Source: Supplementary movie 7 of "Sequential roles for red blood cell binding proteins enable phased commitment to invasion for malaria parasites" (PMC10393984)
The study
The authors use live imaging and CRISPR-Cas9 editing of the malaria parasite Plasmodium knowlesi to study how merozoites, the invasive blood-stage form, enter red blood cells (RBCs). Merozoites are released from a mature parasite stage, the schizont, in a step called egress. One protein studied is NBPXa, an RBC-binding ligand of the RBL family.

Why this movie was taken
It belongs to the part on the location and secretion of NBPXa. The parasites carry NBPXa fused at its C-terminus to mNeonGreen, so green reports the tagged protein. The text cites the movie for merozoites not contacting RBCs; it was probably filmed without added fresh RBCs, but this is not stated for this file. Left: transmitted-light image with green overlaid. Right: green channel alone, with a clock in seconds starting at 000; this panel is blank white in the last frame, for a reason not given. Widefield microscopy at 37 °C; the methods state 1 frame per second. Scale bar 5 µm.

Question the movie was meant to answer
Where is tagged NBPXa in each merozoite, and does its distribution change over time, if at all?

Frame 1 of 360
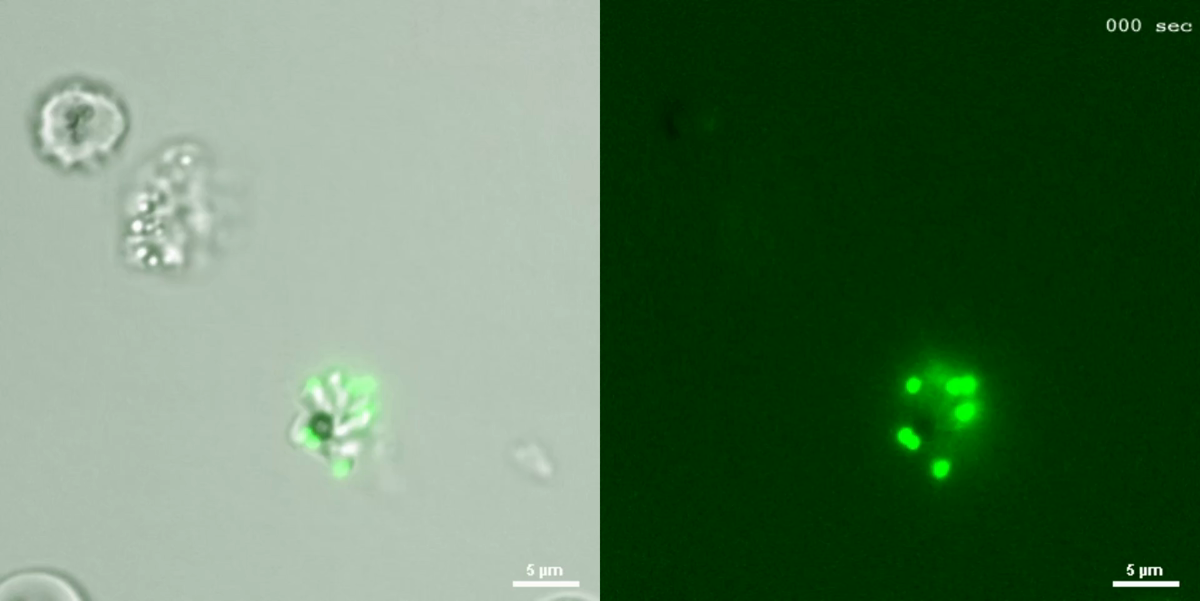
The cell cluster is the product of one *P. knowlesi* schizont, in which the parasite has divided into many merozoites inside a red cell. Elongated pale merozoites radiate like petals around a dark body, the haemozoin left from haemoglobin digestion in the residual body. I see no clear red cell membrane enclosing them, so egress has probably just happened or is under way, although a thin, collapsed membrane could be missed.

A merozoite is polarised: its apical end carries secretory organelles, the micronemes and rhoptries, which release adhesins and invasion proteins in stages. RBL proteins such as NBPXa bind receptors on the red cell, so they must reach the parasite surface to work. In related parasites they are stored apically before secretion.

Here NBPXa-mNeonGreen sits in about six or seven compact foci, mostly at the outward-facing tips of the merozoites, which fits apical storage with apices pointing away from the residual body. Some foci may be overlapping pairs, and the haze probably comes from merozoites out of focus. The neighbouring crenated cell and granular body lack comparable signal.

The test is whether NBPXa stays in these stores or moves onto the surface without host-cell contact. The C-terminal tag reports only the fragment that retains it.

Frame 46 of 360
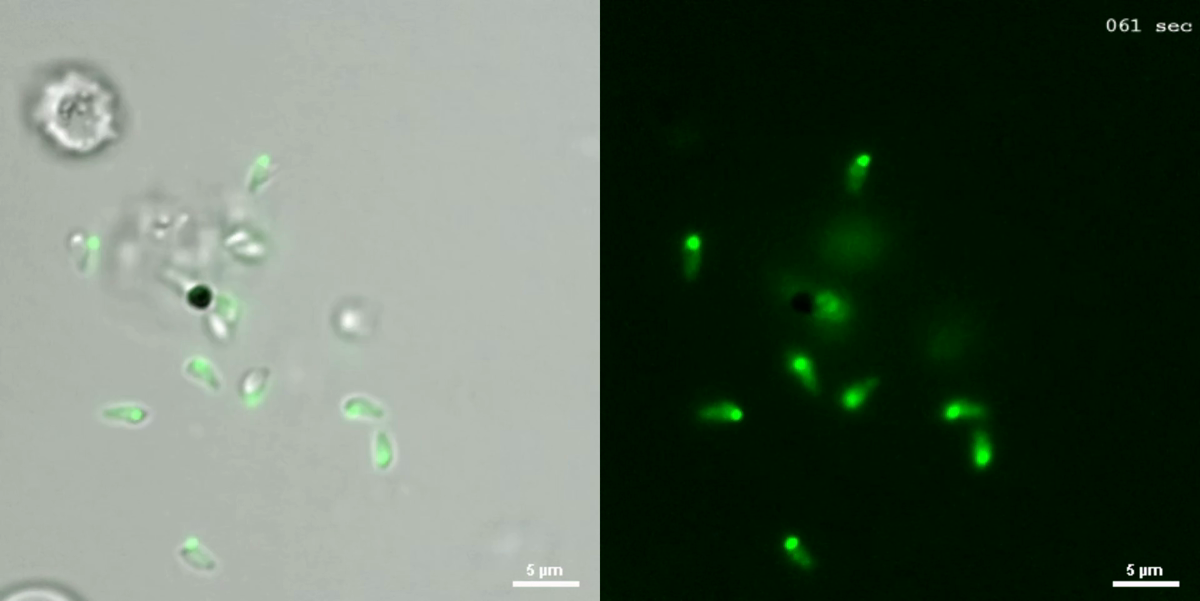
The schizont has now clearly finished egress. The first merozoite pulls free at about 5 s, and by 61 s most are separate, some more than 15 µm from the haemozoin-bearing residual body, with at least one still beside it. Roughly a dozen are visible, more than the first count of foci, so some were out of focus or overlapping. Gliding is the likely cause of at least some of this spread: one merozoite travels about 10 µm in 8 s, spot end first, while the crenated cell shifts only about 1 µm. Its speed, roughly 1.3 µm/s, is close to the 1.1 µm/s reported for *P. knowlesi* gliding (PMC13212327).

Free merozoites now show their polarity: NBPXa-mNeonGreen forms one large bright spot at the broad end, which is the apical pole in merozoites (PMC13212327), so it is presumably the apical store. A weaker glow fills the tapering body. In sharply focused cells the spot outshines the body about fourfold in the first half minute and about threefold by 61 s; the spots are overexposed early, so the real fall is probably larger. That is an early hint that NBPXa is leaving the store without red cell contact. Widefield imaging cannot separate surface from internal signal.

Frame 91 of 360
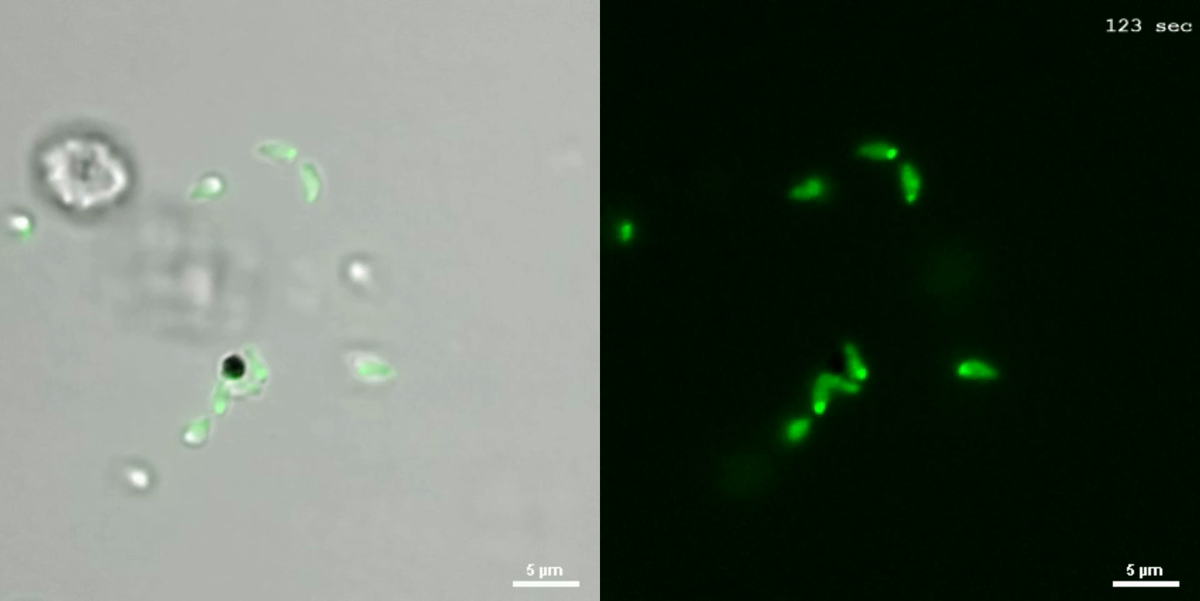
Free merozoites appear to be moving NBPXa from the apical store toward the rest of the cell. At 61 s most have a large bright spot, about three times as bright as the faint tapering body; by 123 s the body has brightened by about a fifth, and the spot, where still distinct, is smaller and only about twice as bright. The shift is gradual. Around 81 s the spots blur and then return, so that dip is focus, but the brighter bodies persist in sharply focused cells. This strengthens the secretion reading, although internal spread remains possible.

One merozoite comes end-first to the edge of the crenated cell at about 83 s and leaves again without entering; its label is out of focus. The others change without touching it, so red cell contact seems unnecessary, though some touch each other. RBL proteins typically span the membrane with a short cytoplasmic tail, so the tag probably stays inside the parasite and would remain even if the ectodomain were shed.

The residual body moves about 6 µm between 80 and 101 s with merozoites attached, while the crenated cell shifts only about 1 µm. Over the same seconds one free merozoite travels about 8 µm, spot end first. Gliding explains this better than shared drift, and the attached cells may be towing the residual body.

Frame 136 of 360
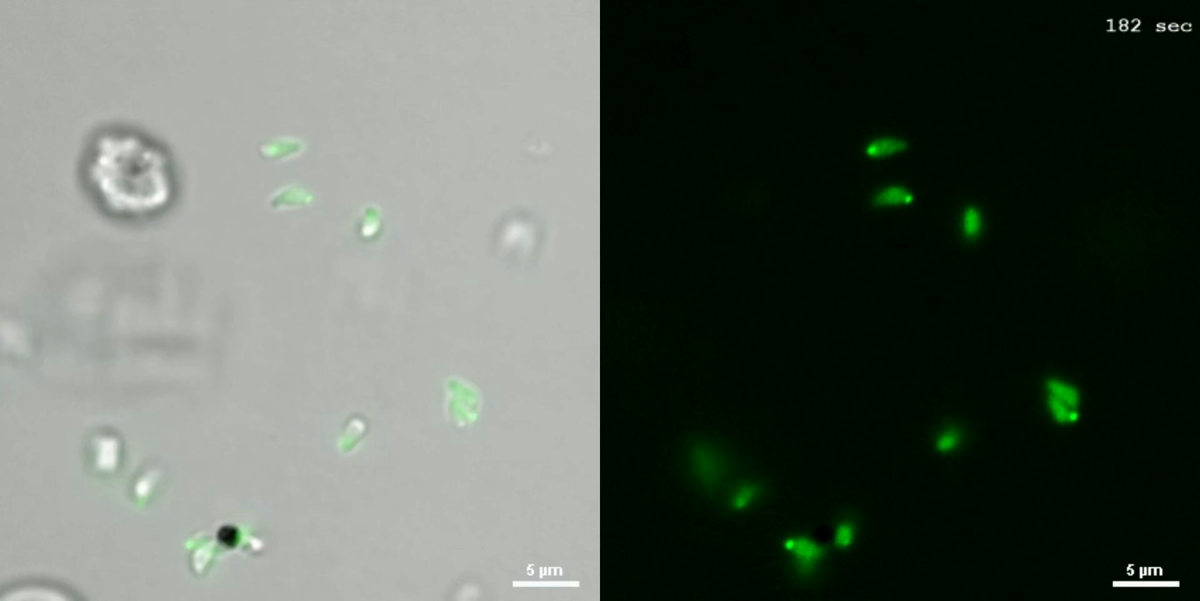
Free merozoites now carry NBPXa-mNeonGreen along most of their length, and the apical store looks largely depleted in many of them. The change is slower than before 123 s: the brightest point was already only about twice as bright as the body and falls slightly further, while small, tight dots remain at one end of several cells. By 172 s several merozoites show almost even bodies. At 182 s a few cells, including two near the crenated cell, keep a distinct dot, which could be unsecreted protein or ligand concentrated at the apical surface. In the same cells a dot can vanish in one frame and return in the next, so focus and tilt decide whether it is seen.

The bodies stay equally bright, while total label per cell falls by about a fifth. Most tagged protein therefore stays with the cell, consistent with secretion onto the plasma membrane, though bleaching or some loss cannot be excluded and widefield signal cannot prove surface location.

One merozoite lingers beside the crenated cell and reaches its edge at about 146 and 156 s, then moves away without entering, still with a dot when it comes back into focus.

The residual body travels roughly 13 µm with merozoites attached while the crenated cell moves only about 3 µm. Shared drift cannot explain that; merozoites may be pulling it, or it floats in a local current.

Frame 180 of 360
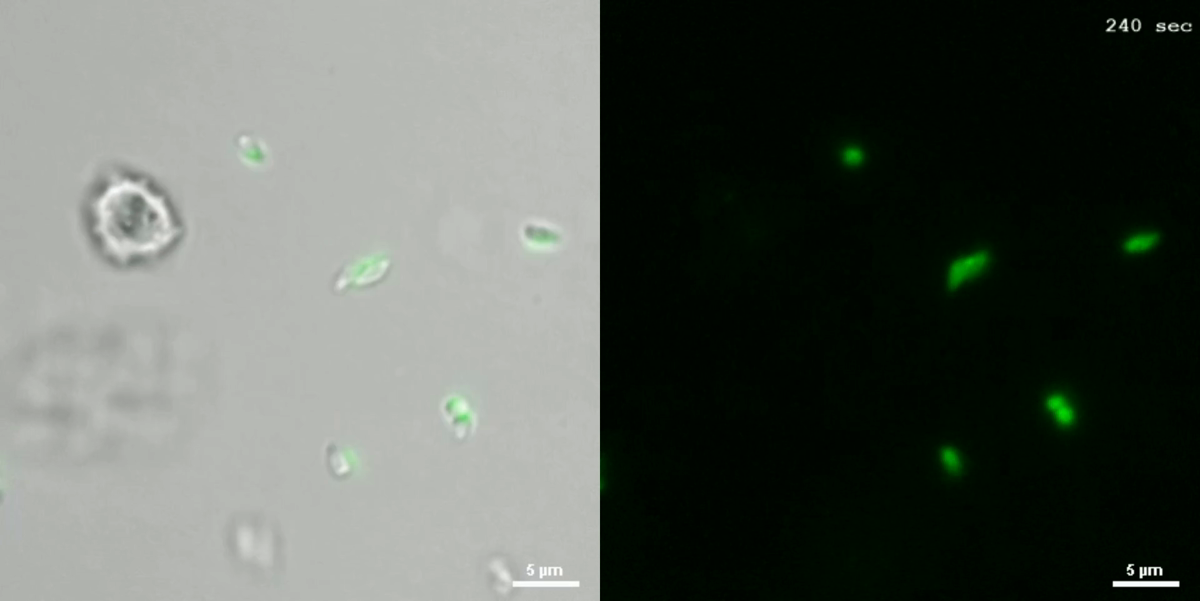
The remaining merozoites have moved most of their visible NBPXa out of the apical store, but a small apical remnant persists in some. Three free cells carry a sharp NBPXa-mNeonGreen dot at one end at about 190 s. In the cell nearest the crenated cell the dot disappears as that cell blurs from about 193 to 204 s, is sharp again at 206 s, and is still distinct at 223 s; the right-hand cell also shows its dot again at 206 s and more faintly to about 227 s. These losses and returns follow focus and tilt, so they do not show that each merozoite empties on its own schedule. Dots are nevertheless fewer among well-focused cells than before 182 s, and at 240 s label is nearly even along the cells that lie flat. The remnant could be unsecreted protein or ligand held at the apical surface. The two bright round signals in the lower pair are probably upright merozoites seen end-on, since transmitted light shows round profiles too, so they are not evidence of retained stores.

One merozoite moves about 4 µm, dotted end first, between 182 and 190 s and meets a neighbour while nearby cells barely shift, which supports apex-forward gliding. Afterward the remaining cells mostly turn and tilt in place. The residual body has left the field.

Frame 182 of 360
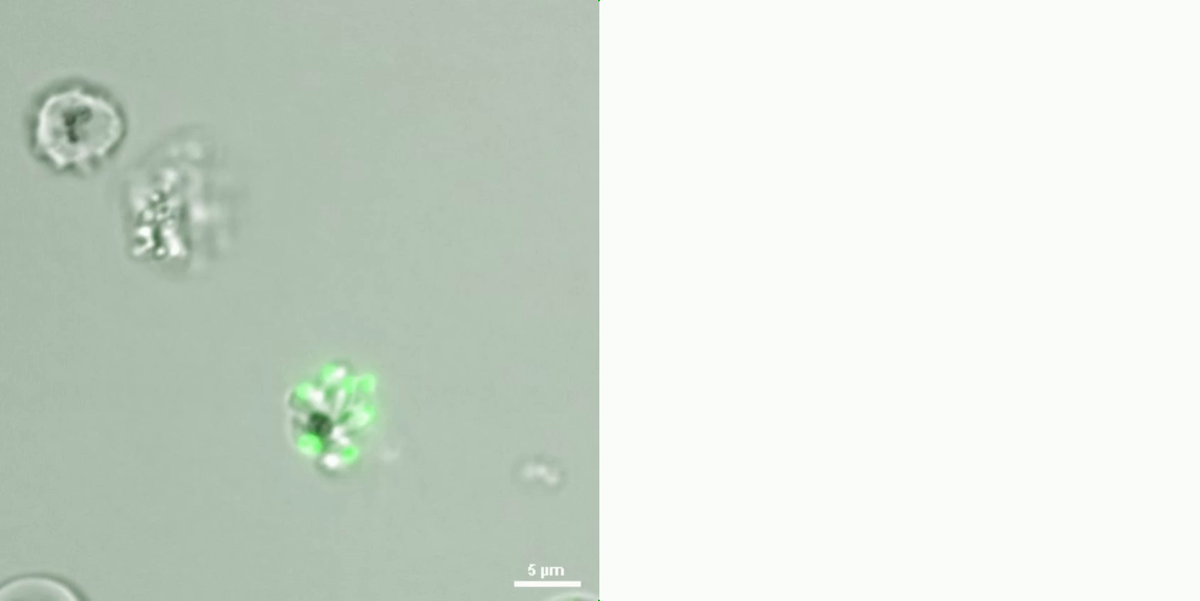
The merozoites have not regrouped or refilled their stores. The movie cuts from dispersed cells at 240 s to an intact cluster, and egress cannot reverse. The haemozoin-centred rosette beside the same crenated cell and granular body is the opening scene: the overlay matches the first pass frame for frame, so this is a replay, and this frame corresponds to 1 s. The fluorescence panel is blank from here on.

The cut puts the two states next to each other. In the cluster, NBPXa-mNeonGreen sits in compact foci, mostly at the outer tips of merozoites still around the residual body. At 240 s, dispersed merozoites carry it along their visible bodies. This contrast supports the earlier reading of release from apical stores without red cell contact, but a replay adds no independent evidence. The overlay background also differs between the two, so the label's position within each cell is safer to compare than its brightness.

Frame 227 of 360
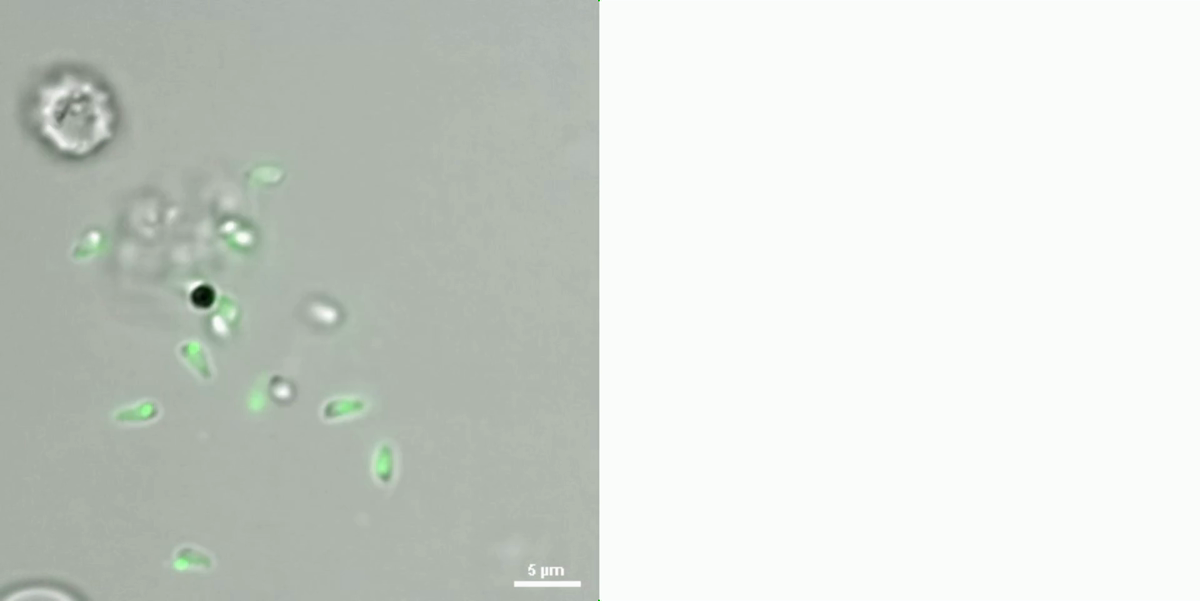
The merozoites complete the same dispersal again. This is the first pass replayed, frame for frame, and corresponds to about 1-62 s. It is therefore not a second egress.

The transmitted-light view helps explain the early movement. While a few cells leave, others stay attached to the residual body, several by their tapering rear, with the NBPXa-mNeonGreen end pointing outward. The residual body travels about 13 µm during this time, yet the crenated cell barely moves and other merozoites end up on the opposite side. Drift of the whole field is therefore a poor explanation; gliding merozoites probably drag it, although a local current remains possible.

NBPXa remains concentrated at the broad end of the free cells that lie flat and in focus. Others seem to carry label only along the body, but tilt, focus and transmitted-light glare can produce that look, so it is not evidence that they have begun secreting earlier. Displaced label beside one round cell probably reflects movement between exposures, so that cell cannot be scored.

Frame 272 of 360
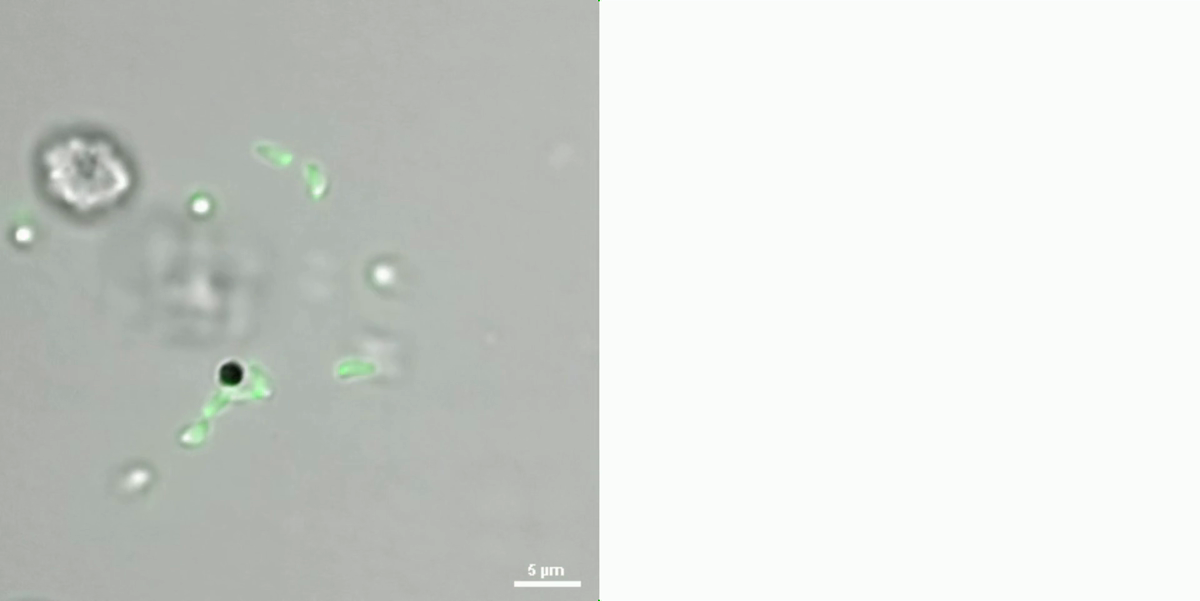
Free merozoites keep moving NBPXa-mNeonGreen out of their apical stores in this stretch of the replay, which corresponds to about 62-123 s of the first pass. The large terminal spots give way to label along the bodies, and only a few cells, such as the one over the granular body shortly before the end, still show a clear spot in the overlay. At the end one upright merozoite seems to have a rim of label around its bright centre. That is transmitted-light glare hiding the middle: at the matching moment the fluorescence panel shows a filled patch, so it is not evidence of surface protein.

An elongated merozoite briefly comes end-first to the edge of the crenated cell, at the equivalent of 83 s. It soon separates without entering, and its label is too weak to score. Contact is judged only in projection.

The residual body moves about 6 µm at the equivalent of 80-101 s while the crenated cell shifts about 1 µm, and the crenated cell makes its own move mainly afterward. Common drift therefore does not explain it, and towing by attached merozoites is plausible. At about the same time one free merozoite advances about 8 µm, spot end first, which favours gliding.

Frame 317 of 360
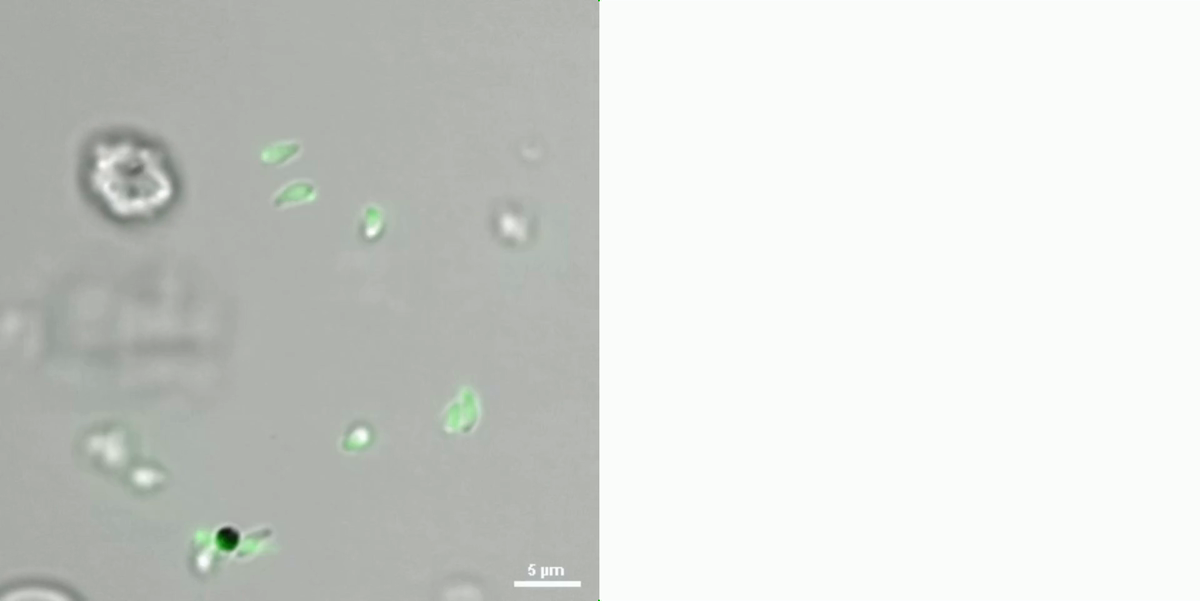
Free merozoites now carry NBPXa-mNeonGreen along most of their length, repeating what the first pass showed at about 123-182 s. In the cells lying flat, including a side-by-side pair, label fills the body with little contrast between ends, consistent with secretion from the apical store and spread over the surface. This is not independent evidence: the overlay compresses small bright dots that the fluorescence panel resolved in several cells at these times, and transmitted-light glare hides label in tilted cells.

Cell movement is clearer here. One merozoite, apparently the same individual throughout, stays beside the crenated cell for about 15 s and twice reaches its edge, at the equivalent of 146 and 156 s. It does not enter, and then moves about 6 µm away in roughly 20 s. Another approaches from the opposite direction while the crenated cell barely shifts. Opposed paths like these favour gliding, although the granular body's own drift shows that local flow is not uniform. A brief visit without entry could mean an unsuitable host surface, or only overlap in projection.

Label appears over the residual body only intermittently, so it probably belongs to attached merozoites crossing it rather than NBPXa accumulating there.

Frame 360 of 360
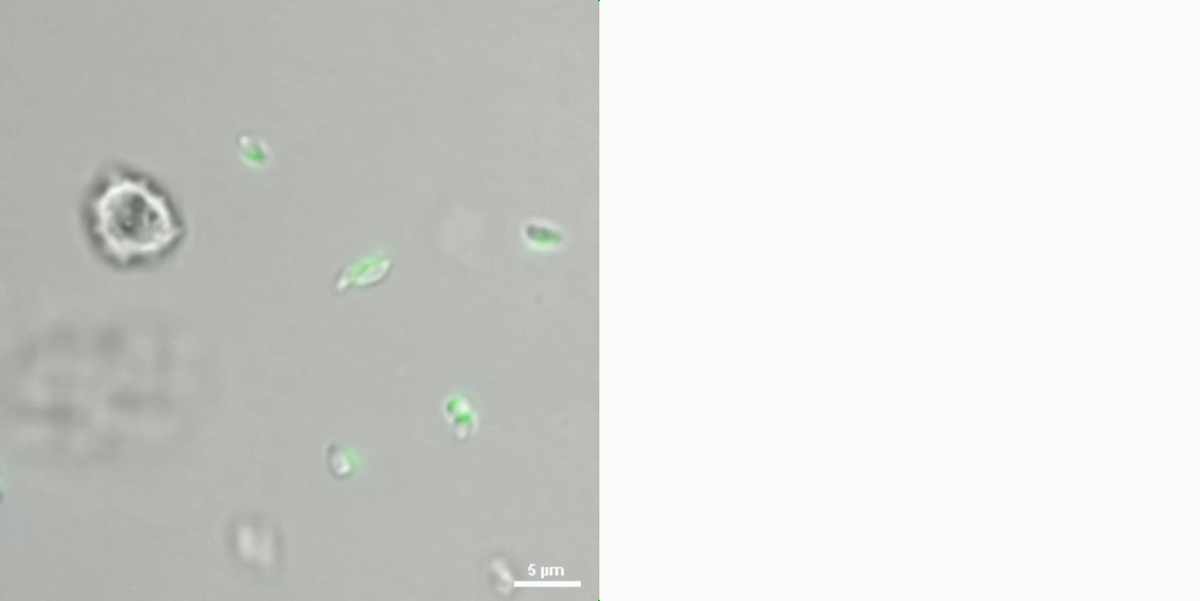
The free merozoites have reached the end state of the first pass (about 182-240 s), with NBPXa-mNeonGreen spread through the cell and no host cell entered. The clearest evidence comes midway, when the cell nearest the crenated cell and another on the far side lie flat and carry label along most of their length. In the fluorescence panel of the first pass the same two cells still showed a small dot at one end, to about 223-227 s, so the apical pool is much reduced but not gone. Several cells then stand upright and tip again by the end. Label offset from their outlines there probably reflects movement between exposures, so its one-sided look is not a refilled store.

One merozoite travels roughly 4 µm early on and meets a neighbour, and the two stay together while turning. Motility therefore seems to give way mostly to turning in place.

Overall, NBPXa appears to leave its apical store over minutes after egress, without sustained red cell contact. Calcium-dependent microneme secretion could drive this: in *P. falciparum*, low-potassium medium alone, as met on leaving the red cell, raises calcium and releases microneme proteins (PMC2816683), and NBPXa was located to micronemes (PMC3464698). Surface exposure remains an inference from widefield signal.

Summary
A *P. knowlesi* schizont releases merozoites whose apical organelles store invasion proteins; NBPXa has been located to micronemes (PMC3464698). At 0 s, merozoites still surround the haemozoin-bearing residual body, with NBPXa-mNeonGreen in compact foci mostly at their outer tips. The first pulls free at about 5 s, and most are separate by 61 s, each scorable cell with one bright spot at its broad end and a weaker body. The spot outshines the body about fourfold at first, threefold by 61 s and twofold by 123 s, while the body brightens by up to about half. After that the change is slow. Small apical dots remain in some cells, the last clear one at about 223 s, and at 240 s label is nearly even along cells lying flat.

This fits secretion from apical stores and spread over the plasma membrane, probably by calcium-dependent microneme release, which low-potassium medium alone triggers in *P. falciparum* (PMC2816683). Some merozoites also move spot end first at about 1 µm/s, as expected for gliding. No invasion is seen. From frame 182 the movie replays the same event, frame for frame, in the overlay, so it is not a second experiment.

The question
Tagged NBPXa starts concentrated at one end of each scorable merozoite, presumably the apex, and redistributes along the body, mostly within the first two minutes and more slowly afterward, without sustained red cell contact. A small apical pool persists in some cells. Frames 1, 46, 91, 136 and 180 (0-240 s) show this in the fluorescence panel; frames 182-360 repeat it in the overlay.

The movie answers the change in distribution clearly, but the location only partly. Widefield imaging cannot separate surface from internal label, no marker identifies the store, and tilt or focus prevents scoring some cells. Early spots are overexposed, and label per cell falls late, so bleaching or loss cannot be excluded. The C-terminal tag cannot show whether the ectodomain is shed. One egress event gives no measure of variation.

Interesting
1. Some merozoites keep a small apical dot more than three minutes after egress, although their bodies are already labelled. Secretion may stop before the store is empty, or some ligand may stay at the apical surface, ready for attachment. Moderately sure that the dot persists, because it returns whenever the cell is sharp; unsure what it is. The movie does not establish that sisters secrete at different times, since focus switches dots on and off. Test: track single cells in 3D, with a surface antibody on unpermeabilised cells and a calcium reporter.

2. The residual body travels about 6 µm between 80 and 101 s and about 13 µm between 123 and 182 s with merozoites attached, while the crenated cell moves about 1 and 3 µm. Gliding merozoites may tow it, suggesting adhesion strong enough to transmit force. Moderately sure; local flow remains possible. Test: cytochalasin D, with tracer beads to map flow.

3. Merozoites reach the edge of the crenated cell at about 83, 146 and 156 s and leave without entering. The host surface may be unsuitable, or the merozoites not ready to invade. Low confidence: few events, and contact is judged only in projection. Test: offer fresh or pre-crenated red cells at set times after egress, scoring label distribution, attachment and entry.

